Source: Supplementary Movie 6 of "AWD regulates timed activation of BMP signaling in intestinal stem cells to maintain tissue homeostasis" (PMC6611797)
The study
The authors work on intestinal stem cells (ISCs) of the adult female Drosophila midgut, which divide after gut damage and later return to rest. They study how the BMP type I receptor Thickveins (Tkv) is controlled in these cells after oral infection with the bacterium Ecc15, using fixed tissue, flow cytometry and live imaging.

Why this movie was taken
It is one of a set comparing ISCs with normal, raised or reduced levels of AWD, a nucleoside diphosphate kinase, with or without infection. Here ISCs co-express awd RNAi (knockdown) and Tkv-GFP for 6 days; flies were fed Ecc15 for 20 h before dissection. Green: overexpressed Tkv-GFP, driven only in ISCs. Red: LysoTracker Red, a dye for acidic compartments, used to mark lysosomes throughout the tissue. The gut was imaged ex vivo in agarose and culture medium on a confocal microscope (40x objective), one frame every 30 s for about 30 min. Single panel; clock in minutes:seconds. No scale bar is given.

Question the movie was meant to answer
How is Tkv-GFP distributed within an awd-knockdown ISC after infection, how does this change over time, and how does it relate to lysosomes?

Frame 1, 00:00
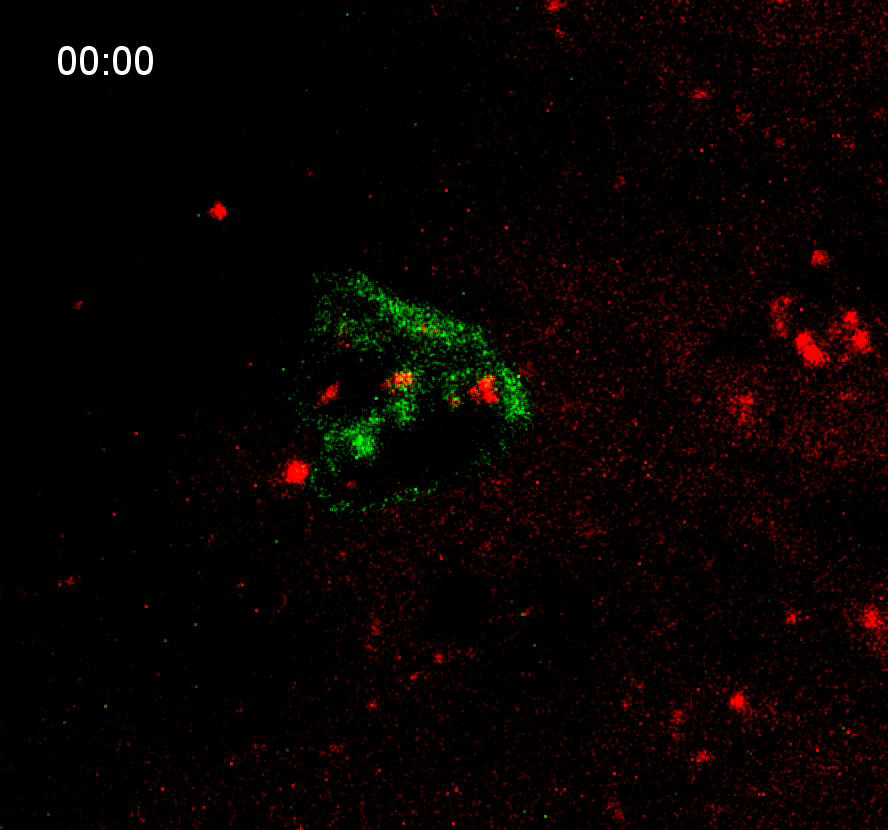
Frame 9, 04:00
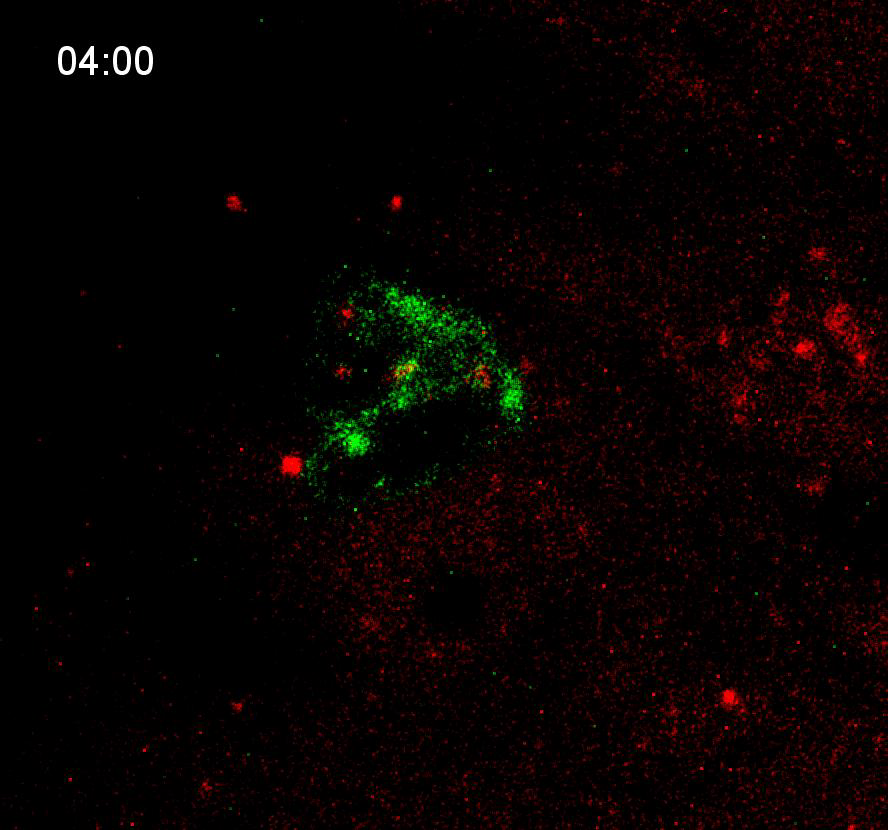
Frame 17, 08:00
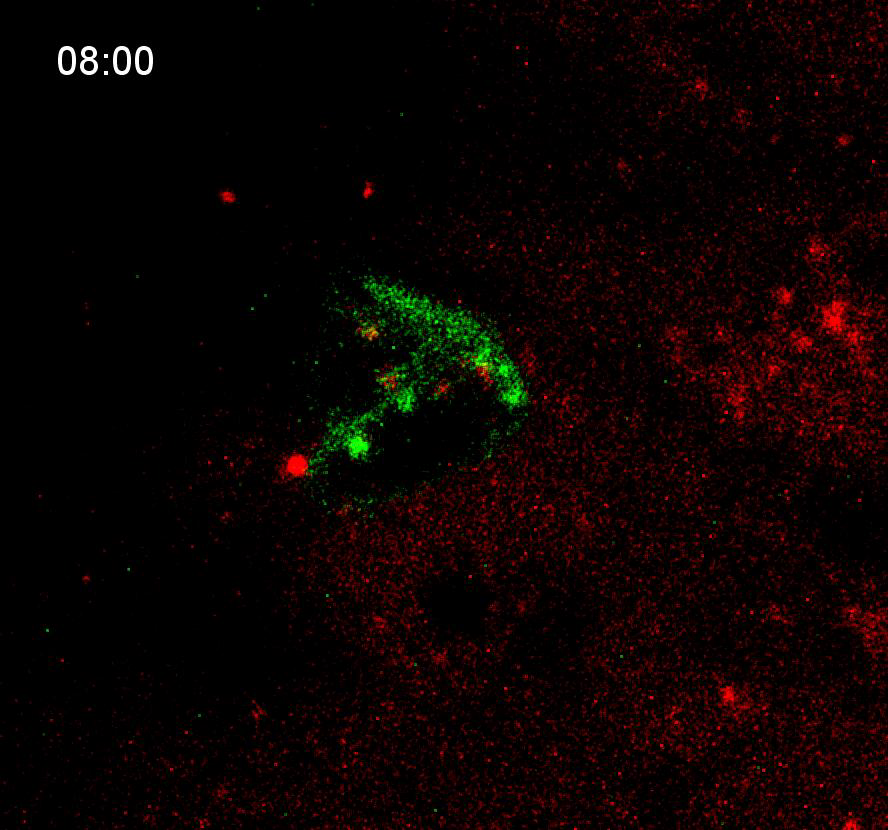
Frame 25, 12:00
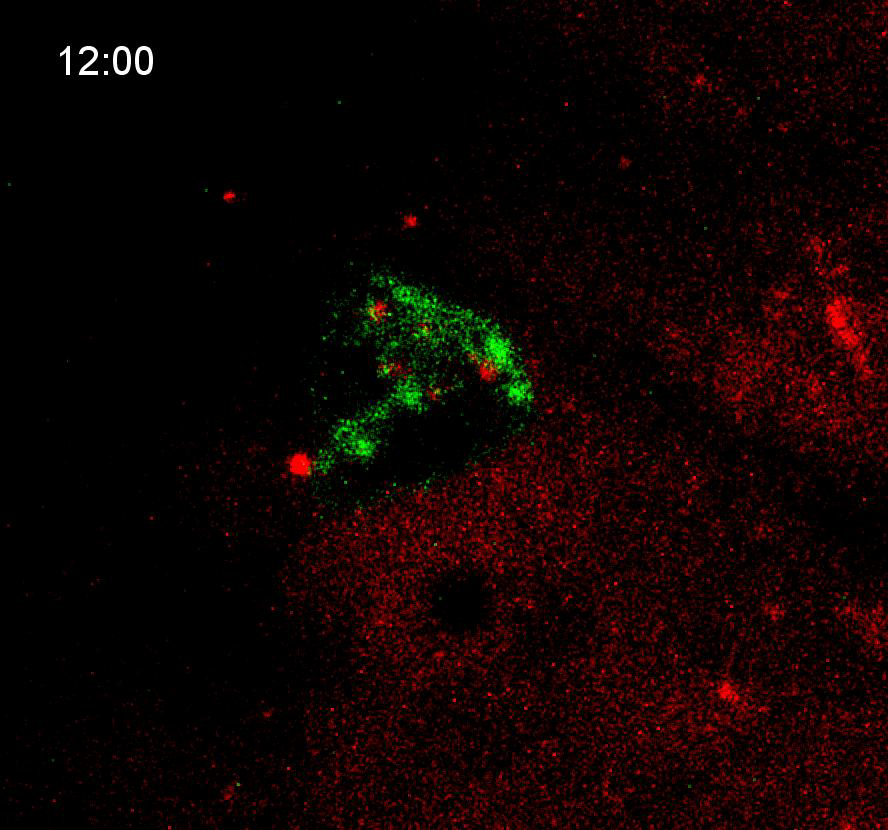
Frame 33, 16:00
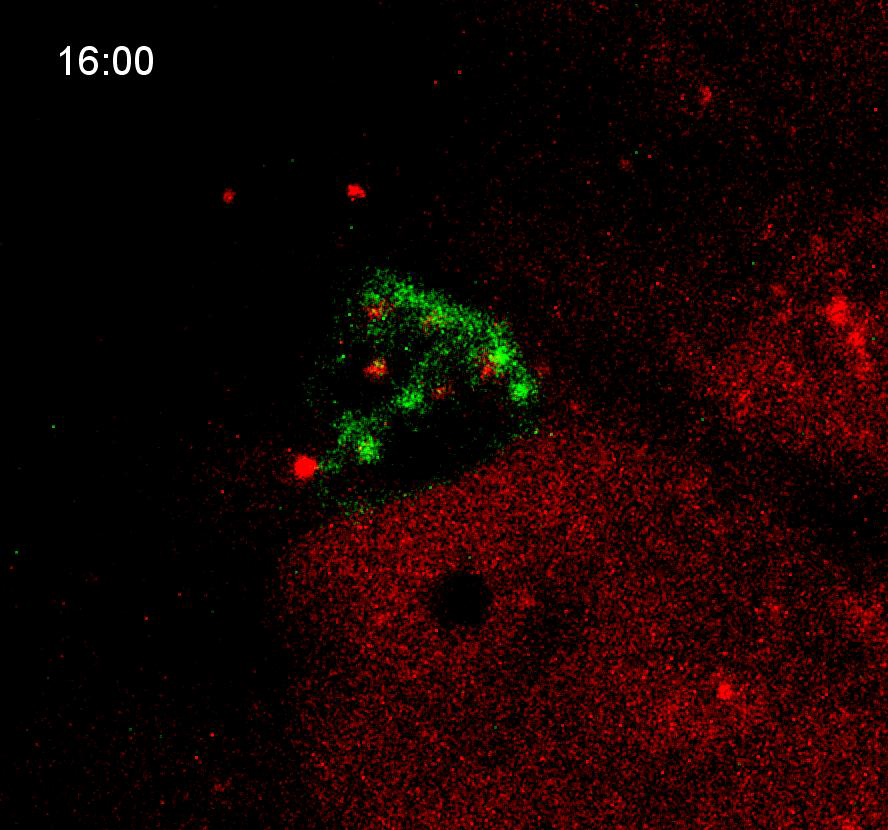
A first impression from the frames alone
Diffuse LysoTracker fills two enterocytes one after the other and stops at their borders. Both enterocytes start almost dark in their cytoplasm and end strongly and evenly stained. The ISC interior, the wedge-shaped area between the two enterocytes and the more distant tissue stay low. The sharp cell-by-cell border argues against a gain change or general dye loading and favours a change of state within single cells. Candidates are plasma membrane damage, cytosolic acidification, dye binding in a failing cell, or light damage. Infection for 20 h could have primed these cells for loss, but the frames show no extrusion.

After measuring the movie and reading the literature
Lysosome dye gradually fills cells beside stem cell
In one of five dye-stained movies, two large gut cells near the filmed stem cell slowly became evenly red over half an hour with a dye meant for lysosomes, while the stem-cell nucleus stayed dark; the cause was not tested, and stress in the dissected gut is the likeliest.

No test of mechanism was possible: there is no depth stack, viability dye, pH sensor or light-dose series. What follows is what was seen in two large cells of one movie; it does not recur in the four other LysoTracker movies, where 9 of 9 measured regions fade.

LysoTracker is a weak base that should be trapped in acidic vesicles. Here the large cell beside the stem cell, probably an enterocyte, becomes evenly red. Its signal rises ninefold in 30 min (11 to 98), while tissue just above it and the stem-cell nucleus stay flat. The frames are joined in blocks of ten with red jumps, but with these removed the cell still goes from 10 to 76. The section is largely the same: its internal pattern at the start matches the end (r = 0.76; mirrored control at most 0.05), and brightening does not sweep across it. Its outline does shift, so some drift is present.

The first description was too strong. The second cell was never dark; it began at twice mid-tissue level and stayed brighter than the first. The two half-rise times are 17 and 20 min, within overlapping curves. The top-right tissue also rises late, and the wedge's rise is mostly at the joins or its border.

Diffuse red is itself ordinary: all four other LysoTracker movies show it from frame 1, and a fixed supplementary panel shows a red haze. Only the increase is unusual. Infection or imaging alone is not sufficient for it.

Dye was given as a short pulse and washed out. Redistribution inside stressed, illuminated tissue is my best guess, at about 55%. Weak-base dye release by light and death of explanted midgut cells are both known. Evidence against simple lysosome rupture is substantial: visible vesicles hold far too little signal, their number in the first cell rises, and stem-cell vesicles brighten late. Vesicles in the second cell do lose signal early. Acidification and membrane failure are untested, and no extrusion is seen.

In every part I read or opened, the paper uses these movies to follow Tkv-GFP puncta and does not report this change. The nearest opened work is dye release from damaged lysosomes in human cells. What is left as new is one unreplicated time course, useful mainly as a caution about LysoTracker in explants. Z-stacks with an impermeant dye and an unilluminated neighbouring field would decide between stress, drift and dye arrival.

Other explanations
Focal or tissue drift, about 15% as main cause and a likely contributor at joins and edges. FOR: EC1's outline shifts; joins; in Movie 3, which moves, a region falls 23.6 to 2.1. AGAINST: internal pattern r=0.76 first-to-last v null <=0.05, no sweep (R2 0.16), stable hole.
Dye arriving in tissue from other stores or residual medium with no cell damage, about 12%. FOR: ISC puncta also brighten late; diffuse staining is normal in 4 of 4 other movies. AGAINST: mid tissue and ISC nucleus stay flat; wash.
Membrane failure or death of single cells, about 7%. FOR: sharp borders, possible widening of EC1. AGAINST: gradual and overlapping, no extrusion seen; no viability dye.
Cytosolic acidification, about 5%: plausible for a weak base, untested.
Gain, contrast or splice effect alone, about 2%. FOR: 28% of EC1's rise at joins. AGAINST: 75.6 v 10.3 remains without them; joins differ by region.
Reversed frame order, about 2%: direction is opposite to all 4 other movies; not excludable from pixels, no positive evidence.
awd knockdown acting on neighbours, about 2%: n=1, driver ISC-restricted, no replicate.

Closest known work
Nearest, opened: PMC10459729. Same: weak-base lysosome dye redistributes (acridine orange to cytosol under blue light); LysoTracker signal lost on lysosome damage. Differs: cultured human cells, induced damage, cytosolic rise shown with acridine orange. 
PMC6277200 (opened): dissected fly midguts have abundant Sytox-positive cells by 2.5 h; differs: no LysoTracker, uninfected.
PMC9578704 (opened): explant death and confocal phototoxicity concerns; death dye over days.
PMC7254985 (opened): LysoTracker Red lost from lysosomes on permeabilisation; HeLa, dye disappears rather than fills the cell.
PMC10448536 (abstract only): enterocyte cytoplasm purge after a pore-forming toxin; different process.
Left as new: only the time course of diffuse LysoTracker in two fly gut cells of one movie. Ten searches of open-access titles and abstracts found no equal case.

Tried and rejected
Global gain change: rejected, mid tissue and ISC nucleus flat. Joins as sole cause: rejected. Wholly different section: rejected, r=0.76 v <=0.05; partial drift kept. Strict sequence of two dark cells: rejected. My first-draft statement that the wedge joins the rise: weakened, mostly joins or border. General effect of infection or imaging: rejected, 4 of 4 others fall. In-plane lysosome emptying as whole source: does not balance. First run of the section test gave no output; rerun in lighter form. Edge tracking before 7 min not used, cell too dim.

